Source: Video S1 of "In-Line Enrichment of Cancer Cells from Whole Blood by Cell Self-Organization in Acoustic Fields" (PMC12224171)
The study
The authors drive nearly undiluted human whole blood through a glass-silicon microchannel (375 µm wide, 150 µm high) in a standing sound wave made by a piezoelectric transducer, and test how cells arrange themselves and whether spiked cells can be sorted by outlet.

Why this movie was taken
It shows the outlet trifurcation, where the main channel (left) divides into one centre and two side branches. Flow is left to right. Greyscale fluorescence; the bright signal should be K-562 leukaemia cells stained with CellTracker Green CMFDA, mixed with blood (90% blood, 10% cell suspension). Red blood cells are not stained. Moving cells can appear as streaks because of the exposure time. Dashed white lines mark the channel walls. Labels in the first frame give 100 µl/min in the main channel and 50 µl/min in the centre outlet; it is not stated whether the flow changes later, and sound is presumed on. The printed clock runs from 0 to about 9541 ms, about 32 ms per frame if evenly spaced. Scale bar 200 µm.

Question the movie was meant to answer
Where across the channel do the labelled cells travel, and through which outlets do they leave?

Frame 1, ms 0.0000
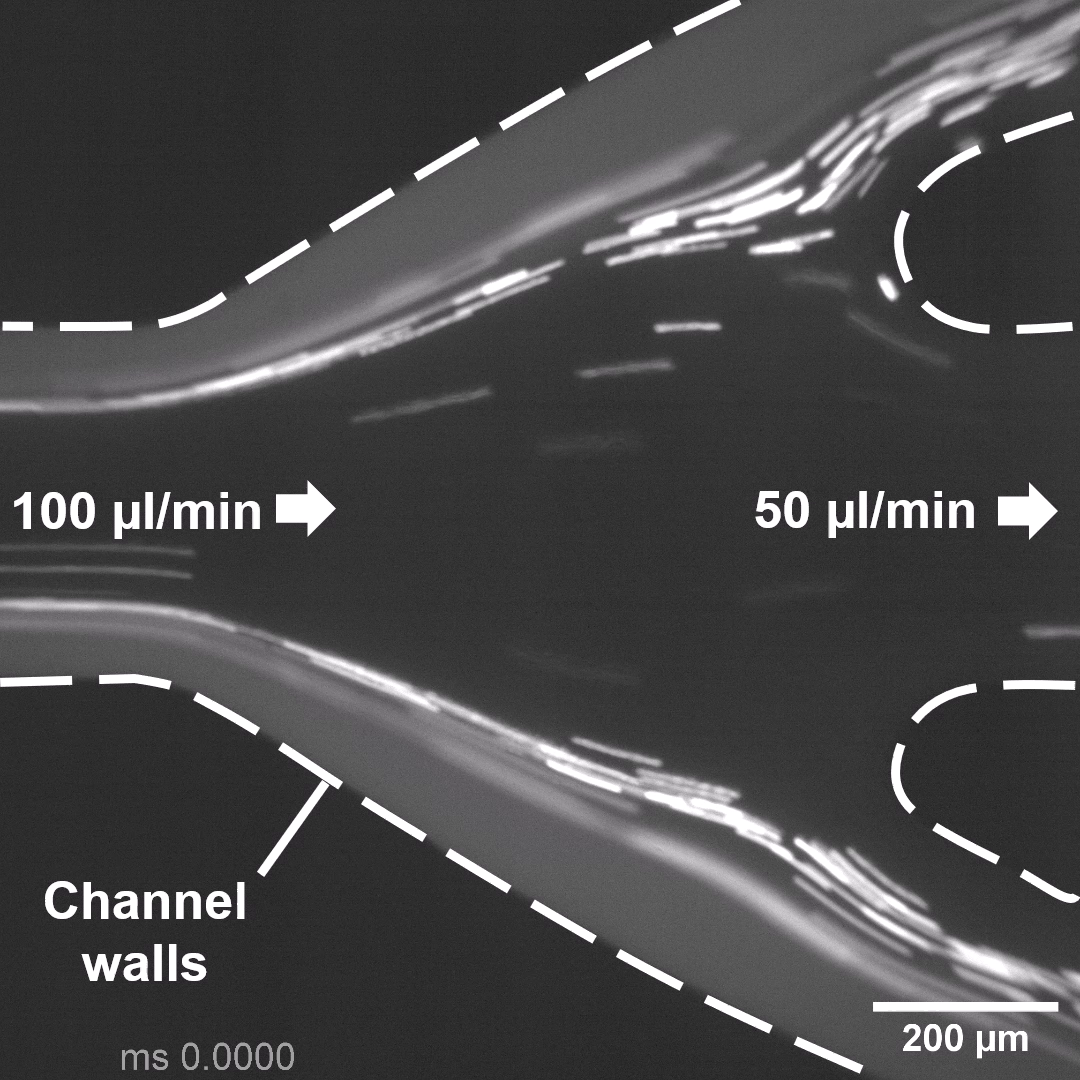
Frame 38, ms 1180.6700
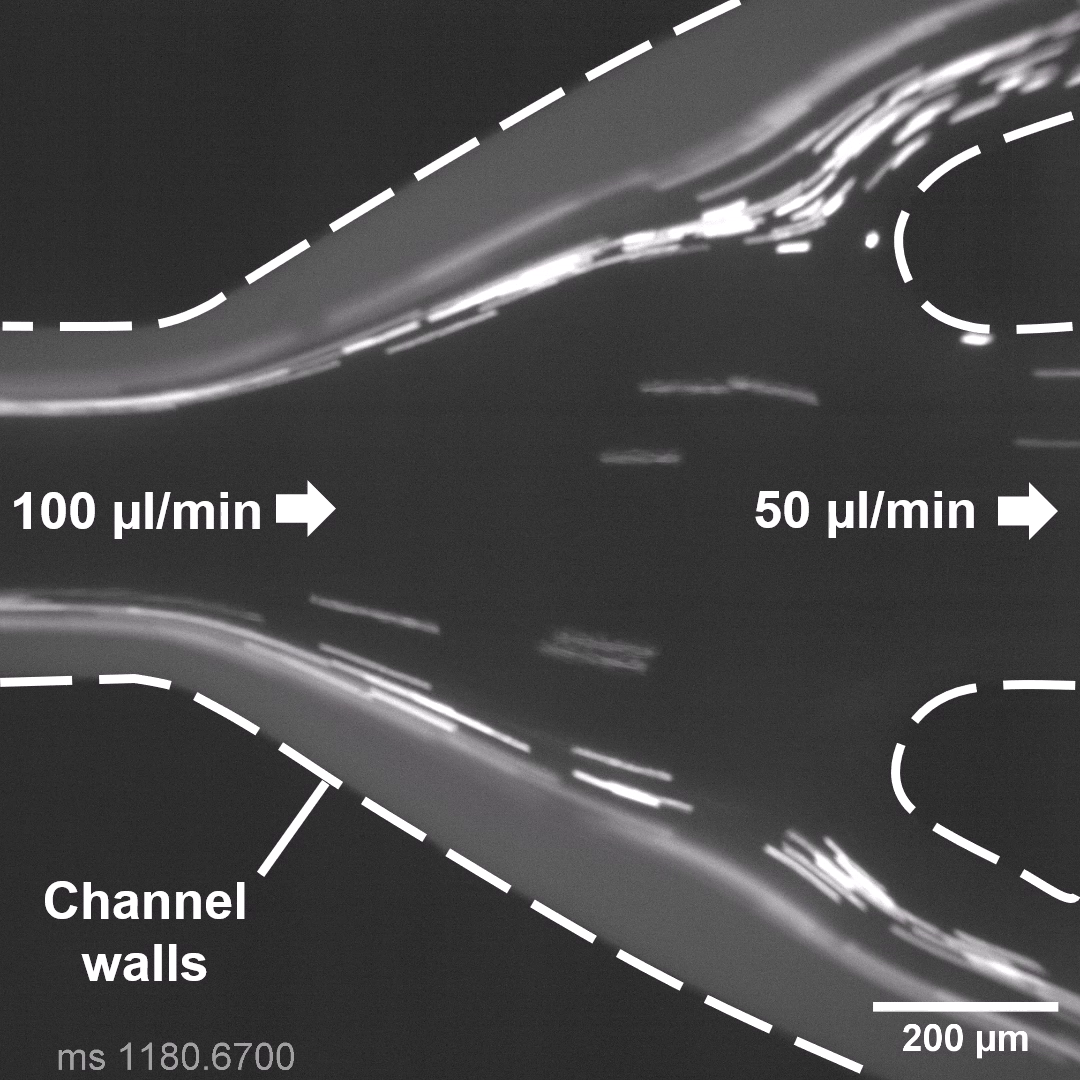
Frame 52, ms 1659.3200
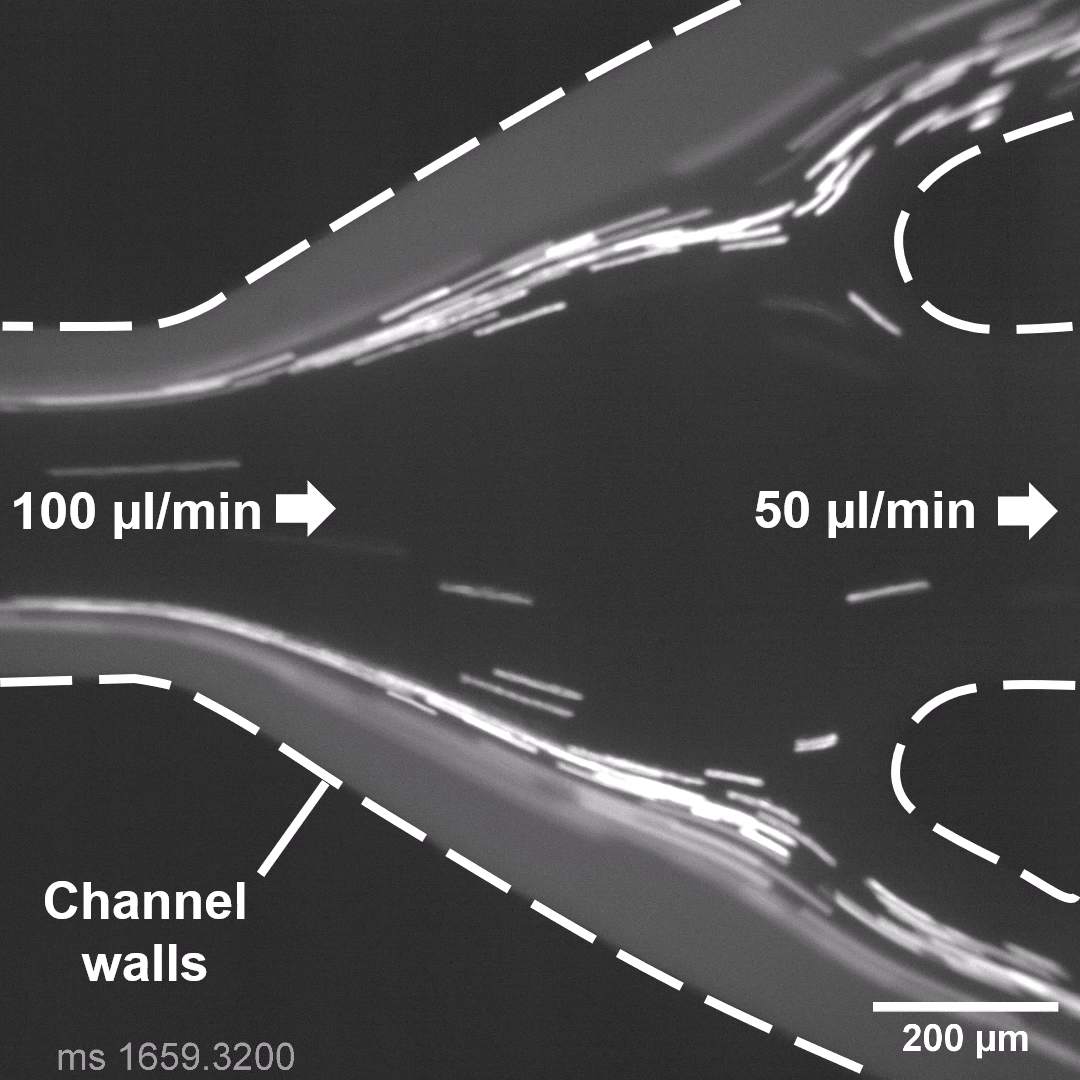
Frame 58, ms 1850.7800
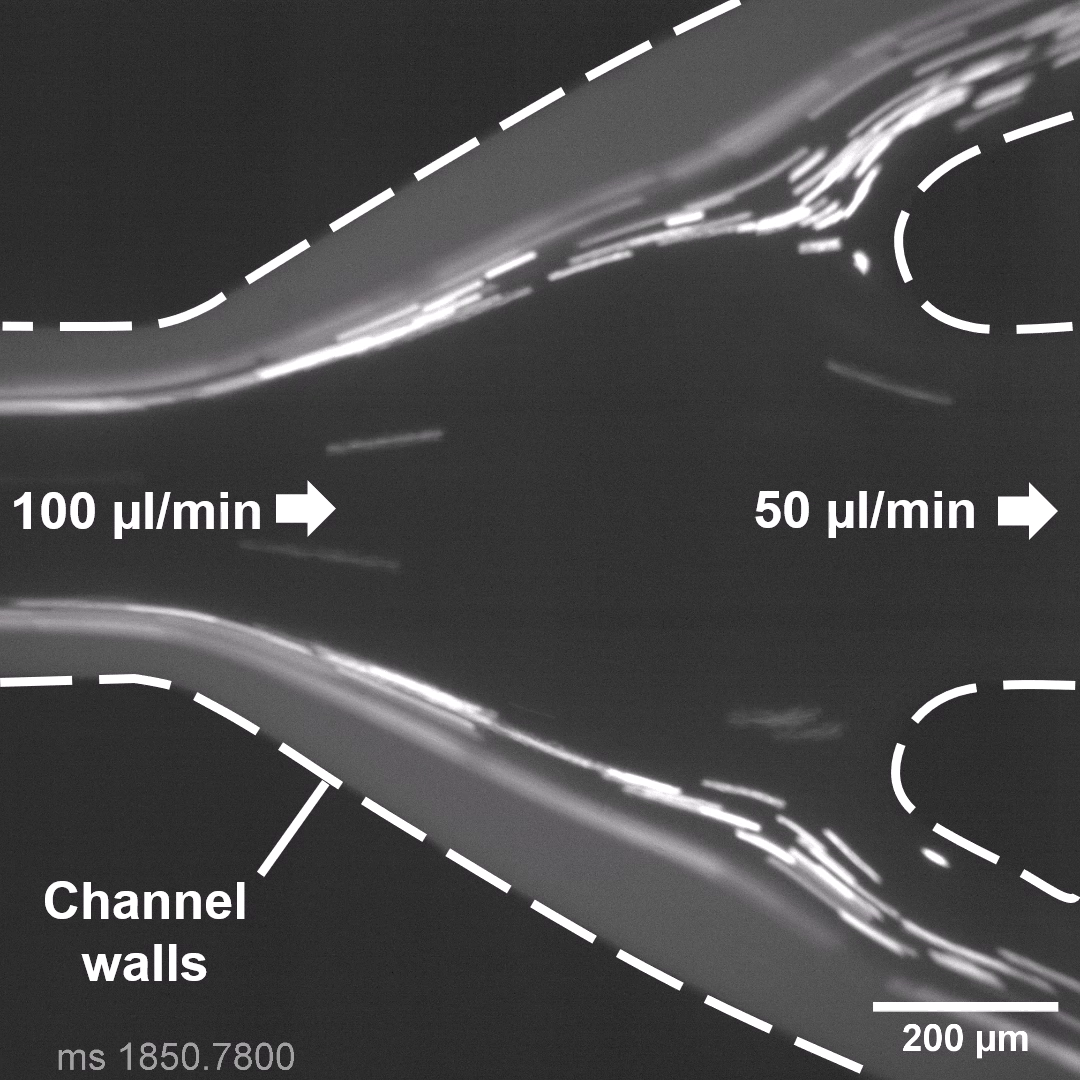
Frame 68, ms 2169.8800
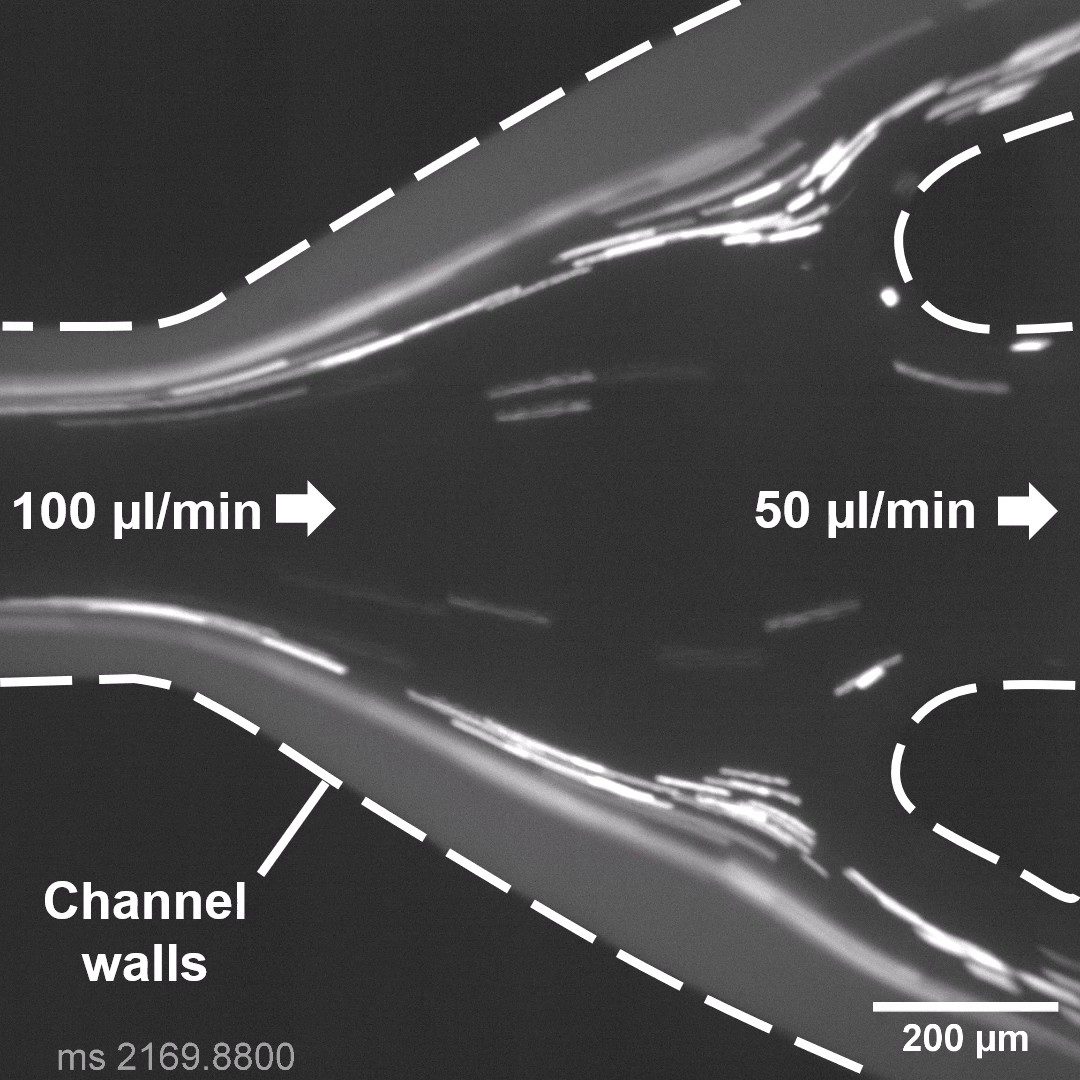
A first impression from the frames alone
Labelled cells form two discrete bands on each side, and the sharp one appears to leave the visible plasma edge. Seen: on each side a sharp lane and a blurred, more wall-ward band stay distinct throughout. Their separation grows from about 15 to 45-50 µm in the widening. In the close-ups the plasma glow seems to end near the blurred band, while the sharp lane near the upper divider runs over a darker background (e.g. frames 1, 228, 231). Inference: the red-cell core may bulge or slope through the channel height, with two preferred cell positions on its surface. One would be near the viewed wall, displaced over the core, and the other deeper and nearer the side wall. A single lateral force balance would give one lane, so depth-dependent acoustics, streaming or settling may add a vertical sorting step. This could change the best position for the outlet split.

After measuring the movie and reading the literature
Sorted white cells travel in two lanes
White blood cells pushed by sound to the edge of a packed red-cell stream run in two separate lanes on each side, one sharp and one blurred; the lanes probably lie at different depths, but depth was not measured and the cause is unknown.

What is missing comes first. No focus series exists, the speed of the blurred lane could not be measured, and two attempts to remove cell halo from the plasma glow failed. The two lanes are therefore seen; their depths are inferred.

Sound gathers red cells into a dense core and leaves clear plasma at the sides. Stained white cells, called monocytes in the movie labels and supplement rather than K-562, are expelled to the core's edge. The authors treat that edge as one line. The movie shows two. At six stations, a sharp lane and a blurred, more wall-ward lane are both resolved in 166-174 of 199 frames. They are about 17 µm apart in the straight channel and 62-77 µm apart across the image near the fork.

Streaks in the outer lane are about twice as wide as in the inner one. Since the outer lane lies over clear plasma, defocus is the likely reason, hence a different depth. Brightness in one lane does not follow the other, so they are not mirror images. Plasma glow is full at the blurred lane and at most about 0.6-0.8 of full between the lanes, as the first reader noted. Whether this region is a half-lit shelf, meaning red cells fill part of the depth, stays open, because cell halo could supply that light.

The widening of the gap is ordinary. A simple duct model carries a 19 µm offset to about 50-56 µm, close to the 56-70 µm measured perpendicular to flow. What needs explaining is the offset in the straight channel: streaming, a tilted core or mixed cell types. Longer blurred streaks hint at faster travel, but blur lengthens streaks too. Work on stabilised gradients reports suppressed streaming, which counts somewhat against that cause.

In print, an outlet doublet is clear in 3 of the 9 panels of Figs 4 and 5 (4A, 5C, 5E), ambiguous in 5D and absent in five. So it is not general. Fig 2C has a weak double peak on one side only; Fig 1C shows faint striping. In one panel, 5C, the inner lane leaves by the centre and the outer by the side, the only sign that the lanes could affect recovery. The text describes one band or layer. I found no description of paired lanes in packed blood. Stepping the focus in the straight channel, with flow rate, sound level and chip orientation varied, would decide.

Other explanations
(a) Same-depth lanes of two cell types or sizes with different equilibrium positions: about 20%. For: isolated monocytes may be mixed; depth not measured. Against: steady extra blur of one lane, and K-562, one cell line, also shows a doublet in 3 of 9 stills.
(b) Within the leading reading, a mid-depth bulge versus lanes near opposite glass walls (tilted edge) is not separated: blurred-lane speed failed.
(c) Widening alone creates the lanes: under 5%, because the offset exists in the straight channel; it probably explains most of the later growth.
(d) Side-wall reflection: about 2%. Against: unrelated contents; in Fig 5C the lanes part into different outlets.
(e) Gamma or saturation: strengthens the faint lane but cannot make a second peak.
Remaining probability: other or combined causes.

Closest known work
Nearest: PMC12224171 (source, opened): same data; cells at the red-cell edge reported, doublet shown but not described. What is left as new is only the description of two lanes and the depth hypothesis.
PMC4873643 (iso-acoustic focusing, passages opened): cells settle where contrast is zero; streaming carries zero-contrast cells in uniform medium and is suppressed in gradients, which counts somewhat against streaming here. No two-lane split in the passages read.
PMC11021555 (PBMCs from whole blood, passages opened): mononuclear cells held outside packed red cells by a barrier medium; no two-lane split in the passages read.
PMC7655847 (channel aspect ratio, one passage opened): streaming depends on channel height; simulation.
PMC7463700 (hematocrit and ultrasound plasmapheresis): abstract only; not labelled lanes.

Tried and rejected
Reflection (rejected). Duct model without vertical motion as sole cause (depth adds about 6 µm). Failed tests: blurred-lane speed, isolated-streak lengths, quiet-frame halo control, halo regression. Lane drift: none beyond 7 px.

